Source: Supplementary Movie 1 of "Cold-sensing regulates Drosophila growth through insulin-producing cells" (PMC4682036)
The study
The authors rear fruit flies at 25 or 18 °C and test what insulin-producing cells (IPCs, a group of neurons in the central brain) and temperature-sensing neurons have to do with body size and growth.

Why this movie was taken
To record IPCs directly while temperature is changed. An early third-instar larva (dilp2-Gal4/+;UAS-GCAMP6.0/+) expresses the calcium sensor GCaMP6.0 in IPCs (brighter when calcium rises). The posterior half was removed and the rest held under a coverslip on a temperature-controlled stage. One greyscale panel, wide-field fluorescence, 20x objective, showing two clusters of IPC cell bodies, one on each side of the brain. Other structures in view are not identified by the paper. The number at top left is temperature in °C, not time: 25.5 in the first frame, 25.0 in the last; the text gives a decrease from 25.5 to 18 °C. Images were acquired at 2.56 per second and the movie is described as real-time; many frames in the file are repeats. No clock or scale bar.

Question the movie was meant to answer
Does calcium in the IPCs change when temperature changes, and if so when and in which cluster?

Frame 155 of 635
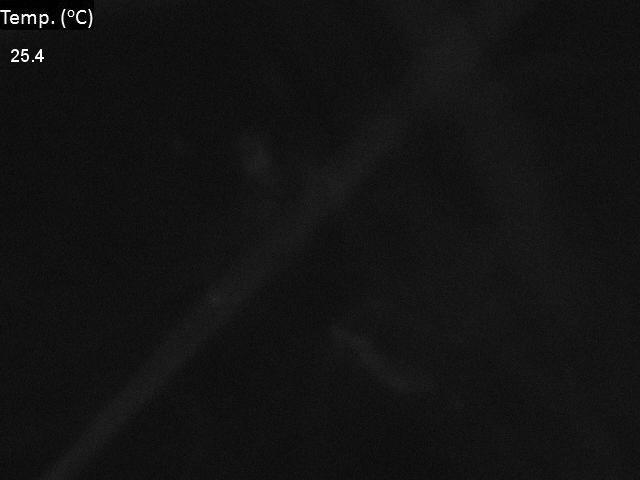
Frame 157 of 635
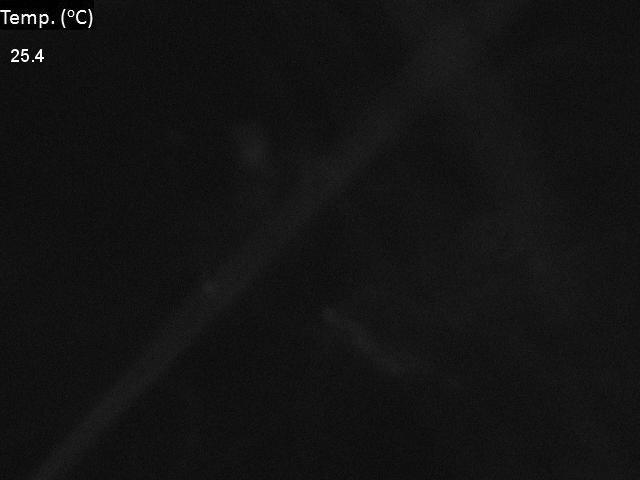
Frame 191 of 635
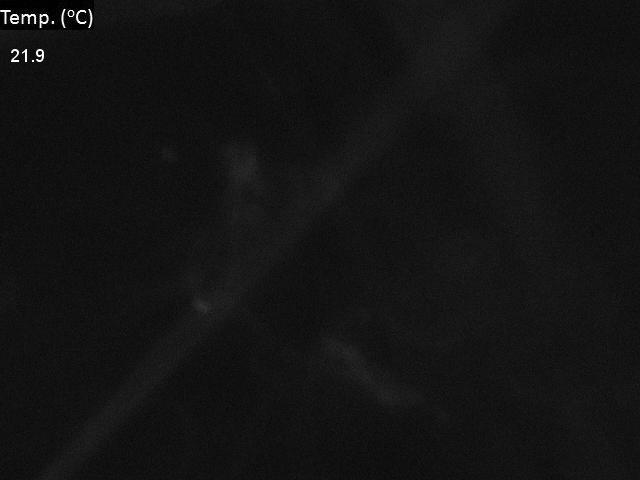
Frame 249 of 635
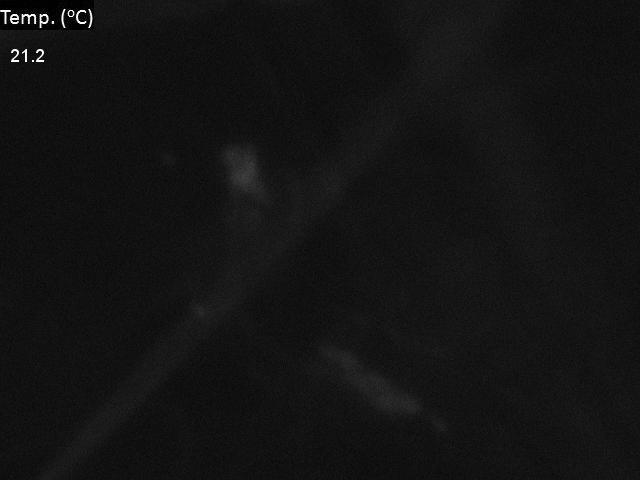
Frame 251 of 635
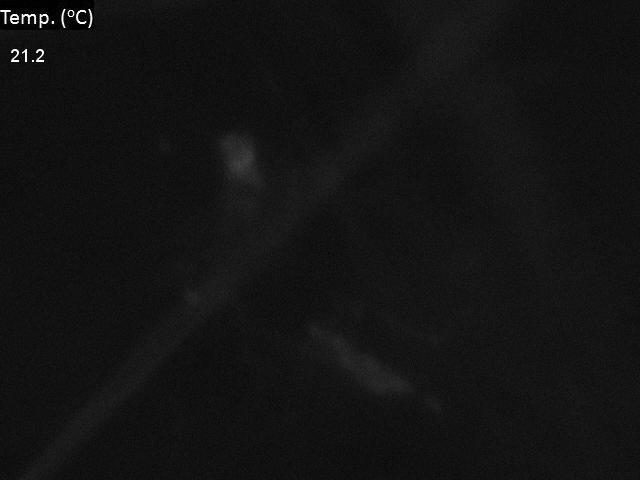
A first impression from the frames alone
Probable IPC neurite meeting point brightens before the cell bodies and dims before they do. Frames: the spot brightens between about frames 164 and 191, ahead of the steep rise in the compact somata (after 191). A faint strand links it to the compact group, and a weaker one to the elongated group. It then dims by 236-249 while the somata are still bright, and the band itself stays level. Established knowledge: IPC axons run to the ring gland and aorta, and GCaMP would report calcium in neurites as well as somata. Inference: the spot may be a crossing, input or release region of the IPCs, so calcium could rise there before the somata fire strongly. If so, somatic GCaMP would miss the earliest part of the cold response, which is closest to peptide output. Focus shift is the main rival, because the speck beside the compact group brightens over the same stretch.

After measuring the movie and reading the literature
Insulin-cell fibres brighten before one cell-body group
In one cooled fly larva, a bright point where fibres from its two groups of insulin-producing cells seem to meet brightened about 4 to 8 seconds before one group of cell bodies and faded sooner than both, but it was not clearly ahead of a weak early rise in the other group.

Three tests that the reader's idea needs cannot be run on this file: a calcium-insensitive reference, a label identifying the spot, and single cells followed with their own neurites. The evidence is one spot in one larva during one cooling event.

Larval insulin-producing cells (IPCs) send neurites to the midline, some crossing towards the corpora cardiaca and others descending to the suboesophageal ganglion. In the movie a point on the midline band lies where strands from both IPC groups appear to converge. The first reader said it brightens before the cell bodies and dims before they do.

For the compact group the pixels agree. The tracked spot rises 50% between frames 141-153 and 171-183 while the compact somata change by 3%. Its lead is 20, 16 and 10 frames at 25, 50 and 75% of the rise, roughly 8, 6 and 4 seconds. It half decays by 227, against 247 and 255 for the two soma groups. The band stays level.

Three results narrow this. The elongated group makes a small step at 165-181, together with the spot, before its main peak at 229; the authors plot this step without comment. With a detrended baseline, spot and elongated group start on the same frame. So the lead holds for one of two groups. Second, the tissue jumps at frame 157 and the first sharpening of the spot is refocusing, without added light; from about 179 integrated light doubles at constant width, which focus does not explain. Third, the compact group's own tract, though faint, does not lead its somata in its own trace (191 against 185).

Difference images show spot, adjacent fibre and a diffuse strand towards the elongated group at 171-183, then the compact tract at 185-191. I infer IPC neurite calcium. Faster rise and decay is ordinary for a thin process beside a large soma; a review describes slower somatic decay in cortical neurons. The spot is not a simple sum of the soma traces (R2 0.62), but neurites of a few early elongated-group cells could account for its early part. Same-cell lead, input and release are untested.

Warming, in another animal, gives no spot and no rise; the optogenetic movies do not show the crossing. The paper measures mainly cell bodies and plots no neurite. Ten searches found no report of IPC neurites leading somata. I rate it a real but narrow observation of a known kind. Two-colour volumetric imaging of single labelled IPCs during cooling would decide.

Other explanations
(1) The spot holds neurites of early-responding cells, mainly elongated-group, with no lead within a cell. About 25% alone, and probably part of the truth. For: elongated step at 165-181 with the spot; both start at 163 with a detrended baseline; pre-cooling correlation 0.84 (spot-compact 0.80, so shared bleaching explains much). Against: the spot keeps rising during the elongated plateau (181-203) and has no second peak at 229; a linear sum of both soma traces explains only 62% of spot variance, residuals positive at 189-195.
(2) Focus or tissue movement as the whole explanation, about 10%; likely for frames 157-171. For: the jump, sharper profiles after it, and the speck also brightening. Against: flux rises at constant width; band level; the speck makes its main rise at 187-191 and half decays at 249 against 227 for the spot.
(3) Spot not dilp2-expressing, or autofluorescence of gut or trachea, about 5%. For: identity not shown. Against: dynamics and connected fibres.

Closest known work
Nearest: PMC4682036 (source, opened): same movie and event; somata only, asynchronous groups; no neurite trace. New here: the timing of a probable neurite spot relative to the compact somata, in one larva.
PMC6664352 (opened, passages): review; calcium decays more slowly in a soma than in a proximal dendrite because of volume. Same kind of effect; mammalian cortex, much faster scale.
PMC8281472 (opened, passages): IPC neurite anatomy, contralateral to corpora cardiaca and ipsilateral to suboesophageal ganglion; no calcium timing in what was read.
PMC10496149 (opened, passages): IPC dendrites in protocerebrum and suboesophageal zone with sensory input; no neurite-before-soma timing in what was read.
PMC8177888 (opened, passages): larval EM map of inputs and ring-gland outputs of IPCs; structure only.
PMC8390926 (abstract only): distinct axonal and dendritic calcium signals in fly nociceptors.
PMC5055474 (abstract only): IPC calcium imaging with leucine.
Ten searches found no report of IPC neurite calcium leading somata.

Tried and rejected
Repeated frames among those kept: none. Pure focus change: rejected after about frame 173-179 by Gaussian width and flux, and by the wide aperture; accepted as contributing at 157-171. Texture near the spot ('left fibres') did rise at 179, but that region contains the responding fibre. Spot as linear sum of soma traces: R2 0.62, structured residuals. Onset of the elongated-side strand: too faint. Baseline choice: flat gives spot 173, compact 185-187, elongated 205-207; detrended gives 163, 173-175, 163. Spot leads compact either way; its lead over the elongated group is not robust. Temperature at spot onset not given: the caption stays at 25.4 from 101 until 175, whereas Fig 2b draws a slope.

